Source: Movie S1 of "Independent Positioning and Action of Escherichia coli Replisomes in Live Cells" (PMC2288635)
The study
The authors fluorescently tag components of the replisome, the protein machine that copies DNA at each replication fork, and follow them in living E. coli K12 cells together with marked chromosomal sites, to ask where replication takes place in the cell and how the machinery and DNA move.

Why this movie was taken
It is a drug-treatment test alongside timelapses of untreated cells. The cell is treated with hydroxyurea (HU, 100 mM), an inhibitor of DNA synthesis, and was chosen because it has already assembled a replisome. Green is Ssb (single-strand binding protein), the replisome marker; red is ori1, a locus about 15 kb from the replication origin oriC, tagged with a repressor-binding array. The colours are as given in the caption; the exact fluorophores are not stated for this movie. The dark rod on blue appears to be the cell body, though the blue channel is not explained. There is one panel, 10 frames, 5 min apart, 45 min in total. No clock or scale bar is visible; when HU was added relative to the first frame is not stated.

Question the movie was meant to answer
When DNA synthesis is inhibited, what happens over time to the number, positions and movement of the replisome and ori1 signals, relative to each other and to the cell?

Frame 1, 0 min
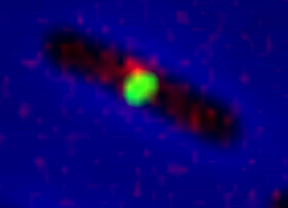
This E. coli cell has gathered its Ssb into a single compact focus almost exactly at midcell, as expected if replication has started and the forks remain close together. Ssb coats single-stranded DNA exposed at forks, mainly on the lagging strand, so a bright focus reports DNA being copied, or a fork that has opened DNA without copying it. Normally two forks leave oriC in opposite directions. The question is whether they stay together in a fixed factory or travel separately along the DNA.

Ori1 forms one weaker focus beside Ssb, partly overlapping it but offset across the cell's width. At typical fork speeds of several hundred bases per second, 15 kb is copied in under a minute, so ori1 may already be duplicated with its sisters still unresolved. One focus cannot distinguish this from a single copy. The nearness to Ssb suggests an early stage of replication, with little DNA yet separating ori1 from the forks.

Hydroxyurea inhibits ribonucleotide reductase, starving forks of dNTPs so that they slow or stall. The test is whether Ssb and ori1 can still separate and move apart when little DNA is being made. The rod shows no clear constriction, so division is not evident.

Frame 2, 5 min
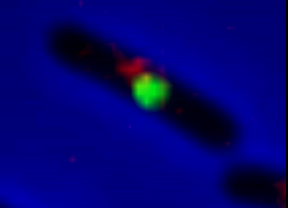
The replisome remains assembled and the forks stay together: Ssb still forms one compact focus near midcell, and ori1 still touches its edge. Ssb's persistence shows that single-stranded DNA remains exposed, but not that it is being copied, because a dNTP-starved fork can also hold Ssb.

Ori1 has become broader and lies slightly more toward one cell half, with Ssb slightly toward the other. This could be the sister origins loosening or the locus jiggling within the nucleoid, but the shift is about a focus width or less, so I would not call it segregation. At normal speed each fork would copy roughly 200-300 kb in 5 min. Even so, unsplit ori1 does not prove arrest, because in untreated E. coli, sister origins typically stay together for many minutes after being copied. The fainter haze of ori1 signal along the cell probably reflects display scaling rather than repressor loss. The cell shows no clear growth or constriction.

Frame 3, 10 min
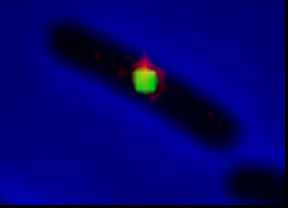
The forks and ori1 stay together at midcell, and ori1 has come back to the replisome instead of continuing away. Its signal now overlaps Ssb and partly surrounds it, with its strongest part still on the same side across the cell's width. This reversal favours the locus jiggling within the nucleoid over early sister separation as the explanation for the offset at 5 min. The fainter ori1 signal on the far side of Ssb is too weak and continuous to count as a second origin.

The Ssb focus is smaller but remains single. Shorter single-stranded stretches or closer forks could explain this, but so could focus or display scaling. There is no sign of the growing Ssb signal expected if helicase kept unwinding DNA well ahead of starved polymerases. Probably the forks are slowed or stalled with little new DNA between them and ori1, although untreated sister origins can also remain together this long. Cell length is essentially unchanged.

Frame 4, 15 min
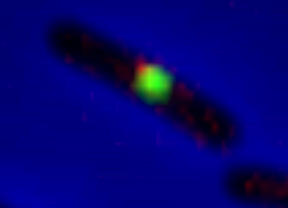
The forks remain gathered in one place and ori1 stays against them, so another 5 min has not produced two replisomes or two resolved origins. Ssb still forms a single focus near midcell, shifted by less than its own width toward the half nearer the neighbouring cell. Ori1 persists as a small spot on the flank it has kept since the start, now at the edge of Ssb facing the far pole, a displacement small enough for local chromosome jiggling.

The Ssb focus is broader than at 10 min, reversing that shrinkage. Stalled forks could be exposing more single-stranded DNA, or the two forks could be slightly apart but unresolved. Its size has fluctuated, though, so focus or display scaling may suffice, and I would not yet call this Ssb accumulation.

Ori1 is weaker against a speckled haze. Similar speckles appear in the neighbour and outside the cells, so this is mostly amplified background, not new origins or proof of repressor release. The cell has not visibly lengthened or constricted. Continued cohesion fits forks short of dNTPs, but does not prove arrest.

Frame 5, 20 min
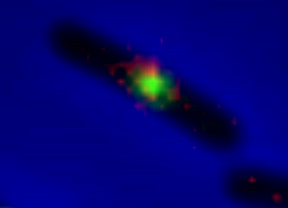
The forks remain together near midcell with ori1 still attached, so the cell has now gone 20 min without visibly separating its replication machinery or its origins. Ssb has one bright core, and the fainter signal around it forms no second focus. The core is smaller than at 15 min, so that broadening was not the start of steady Ssb build-up on unwound DNA.

Ori1 has slid a fraction of a cell width along the long axis, back toward the Ssb core, while keeping to the same flank. It moves back and forth without progressing toward either pole, as expected for a locus jiggling in a confined part of the nucleoid. The weak patch beyond Ssb is no brighter than scattered background, so I would not count it as a sister origin.

At normal speed each fork would have copied about 1 Mb by now. Prolonged closeness therefore makes slowed or stalled forks more likely, though an untreated comparison is still needed. The cell has not visibly lengthened.

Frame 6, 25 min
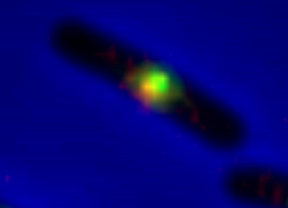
The forks and ori1 remain together near midcell, but ori1 has moved to the other side of the replisome. Its strongest signal has crossed the cell's midline and now overlaps Ssb from the opposite flank, while the Ssb core has barely moved. Being roughly a focus width, and almost entirely across the short axis, this swap brings neither signal closer to a pole, so it is not segregation. Most likely the two are close on the DNA but loosely linked, and ori1 jiggles around the forks within the nucleoid. A slight roll of the rod could also swap projected positions, although the steadiness of Ssb makes roll alone less likely.

The swap weakens my earlier idea that ori1 keeps to one flank. It also shows that local chromosome motion continues, so the lack of separation is not simply because the DNA is immobile.

Ssb is still one core, without clear build-up or loss, so single-stranded DNA probably persists at slowed or stalled forks. Any cell lengthening is too small to separate from drift.

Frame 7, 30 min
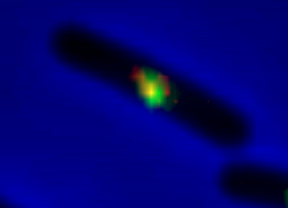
The forks and ori1 still occupy the same small region at midcell after 30 min, and their brightest parts now almost coincide. Ssb has crossed the cell's short axis to the flank ori1 moved to at 25 min, while ori1 has stayed close to where it was. This time it is Ssb that moves across and ori1 that holds still, so both jiggle locally without heading for a pole, and the forks and origin-near DNA lie as close together as at any time so far.

Around this shared centre Ssb is patchier and spread across the cell's width, and weaker ori1 patches flank it along the long axis. Sister origins could be starting to loosen, or the two forks could be slightly apart. However, the pieces are joined, lie within about a focus width of each other and appear in a dim, uneven frame, so noise could produce the same pattern. I would call this a split only if the patches persist and move apart.

Ssb still shows no clear build-up, which fits forks held back by dNTP shortage without extensive unwinding. The cell's length is unchanged since 25 min.

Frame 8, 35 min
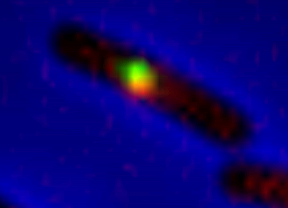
The forks and ori1 have shifted together toward the pole away from the neighbouring cell and remain one compact pair, so the patchiness at 30 min did not lead to separation. Ssb makes its largest step so far, about a tenth of the cell's length or one focus width, and ori1 goes the same way by somewhat less. This shared motion suggests that forks and ori1 ride on the same piece of nucleoid, probably because little DNA has been made between them. Both still lie near the middle of the cell and move to the same side, unlike sister forks or origins parting toward opposite halves. A single step cannot show directed transport.

Ssb is again a single core, and ori1 has one clear focus overlapping its edge. The ori1 patches that flanked Ssb have not become a second focus; the faint signal toward the far pole is no stronger than the amplified haze. My suggestion that sister origins might be loosening is therefore weakened. Ssb has also moved back across the cell's width to about the midline, leaving ori1 on the flank it has held since 25 min but now slightly nearer the neighbouring cell than Ssb.

Persistent Ssb without sustained build-up still fits stalled or very slow forks. The cell shows no constriction and is only about 5% longer than at the start.

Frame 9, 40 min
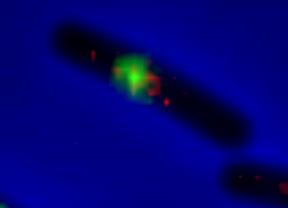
The replisome persists as one Ssb core, so single-stranded DNA is probably still exposed at slowed or stalled forks after 40 min. Along the cell, the core has kept the off-centre position it took at 35 min, so that step was not a one-frame flicker, but it has gone no further toward the pole. The dim Ssb halo around it is broad enough to spill past the cell edge, so blur or display scaling explains it better than new Ssb loading or separating forks.

Ori1 is harder to follow: its strongest patch near the forks abuts Ssb on the side toward the neighbouring cell, with a weaker patch on the opposite side along the long axis. This flanking pattern resembles 30 min, and faint signal lay near the weaker patch at 35 min, so loosening sister origins cannot be excluded. However, the signal is fragmented, and isolated specks, one as bright as that strongest patch, appear elsewhere in this cell and more faintly in the neighbour, so bleaching or noise could have broken up one focus. I would not count two origins. The cell still shows no clear lengthening or constriction since 35 min.

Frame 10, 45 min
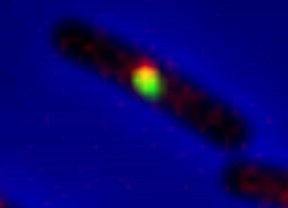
The replisome region and ori1 end the movie as they began, one Ssb focus at midcell with one ori1 focus overlapping its edge. Ori1 is back on its original flank and slightly toward the pole away from the neighbouring cell, nearly the arrangement at 0 min. Ssb's step along the cell, nearly a tenth of its length, undoes the shift seen at 35 min, so that shift was a reversible excursion and not the start of segregation. The ori1 patches flanking Ssb at 40 min have not persisted as two foci, so they were probably noise or brief fluctuation.

At normal speed, each fork would by now have copied most of its chromosome arm, leaving ori1 far behind along the DNA. In other work, copied oriC sisters stay together for 19-30 min in untreated, slow-growing cells [PMC3749930], so one ori1 focus after 45 min is longer than that delay alone would explain if ori1 was copied by the start. Their lasting closeness fits forks stalled or crawling for lack of dNTPs near the origin, and suggests that separation needs ongoing synthesis. The single Ssb focus is weaker evidence, because untreated sister forks can also stay close [PMC5293282].

Persistent Ssb shows that single-stranded DNA probably remains, not that polymerases are still bound. The cell has lengthened by only about 5%, so general growth inhibition could contribute, and one cell without its untreated comparison cannot settle cause.

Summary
Replication forks expose single-stranded DNA, which Ssb coats, so an Ssb focus marks active or stalled forks. Hydroxyurea inhibits ribonucleotide reductase and starves forks of dNTPs. At 0 min this cell has one Ssb focus at midcell with ori1 at its edge, consistent with forks close to the origin. From 5 to 20 min Ssb remains one focus and ori1 stays against it on the same flank, shifting by about a focus width or less. By 25 min ori1 has crossed to the opposite flank while Ssb holds still, and at 30 min Ssb follows, so their brightest parts nearly coincide. At 35 min both shift together toward one pole, Ssb by about a tenth of the cell's length; Ssb stays there at 40 min and is back at midcell by 45 min. At 30 and 40 min the signals look patchy, but by 35 and 45 min each is again a single focus, so no lasting split follows. At 45 min ori1 is back on its starting flank. At normal speed each fork would have copied most of its chromosome arm. The forks have therefore probably stalled or slowed near the origin, while the DNA around them keeps jiggling.

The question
In this cell, Ssb and ori1 each remain essentially one focus, touching or overlapping near midcell for 45 min. They shift locally and swap flanks, and one shared excursion along the cell reverses, so neither shows net travel toward a pole. The 0, 10, 35 and 45 min frames show this best, and 25 min shows the swap. The 30 and 40 min frames are too noisy to exclude brief loosening. The movie answers clearly what happened to number and position here, but only partly what inhibition does. Lasting nearness of ori1 to the forks is the stronger evidence, since copied oriC sisters normally part after 19-30 min in slow-growing cells [PMC3749930], whereas sister forks can stay close even in untreated cells [PMC5293282]. In other work, forks slow gradually at 2.5-5 mM hydroxyurea and frequently stall at 10 mM [PMC2773459], so 100 mM should hold them back strongly. The movie suggests that fork and origin separation needs ongoing synthesis. However, one cell, no untreated comparison in this movie and an unknown time of drug addition leave the cause unproven.

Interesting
1. Ori1 changes flank relative to Ssb by 25 min and returns by 45 min. The locus may be loosely tethered to the forks and free to move locally, although cell roll could mimic this. At 25 min only ori1 moved, which makes roll alone less likely, and at 35 min both moved along the cell, which roll cannot produce. Confidence is moderate; faster three-dimensional imaging with a fixed cell-axis marker would test it.

2. Ssb persists without sustained build-up. Helicase may slow along with starved polymerases, limiting unwinding. Confidence is low, because display scaling varies and limited free Ssb could cap the signal. Raw, calibrated Ssb intensities alongside tagged helicase and polymerase would test this and show whether the machinery stays bound.

3. The cell lengthens by only about 5% in 45 min. In other work, replication stress usually induces the SOS response, which blocks division while cells keep elongating, but severe dNTP shortage in a ribonucleotide reductase mutant led to elongated cells that stopped growing [PMC2773459]. Here growth itself may be impaired, which could also hold back origin separation, or growth may simply be slow. Confidence is low to moderate. Growth rates with and without hydroxyurea, an SOS reporter and a drug washout would help separate these.

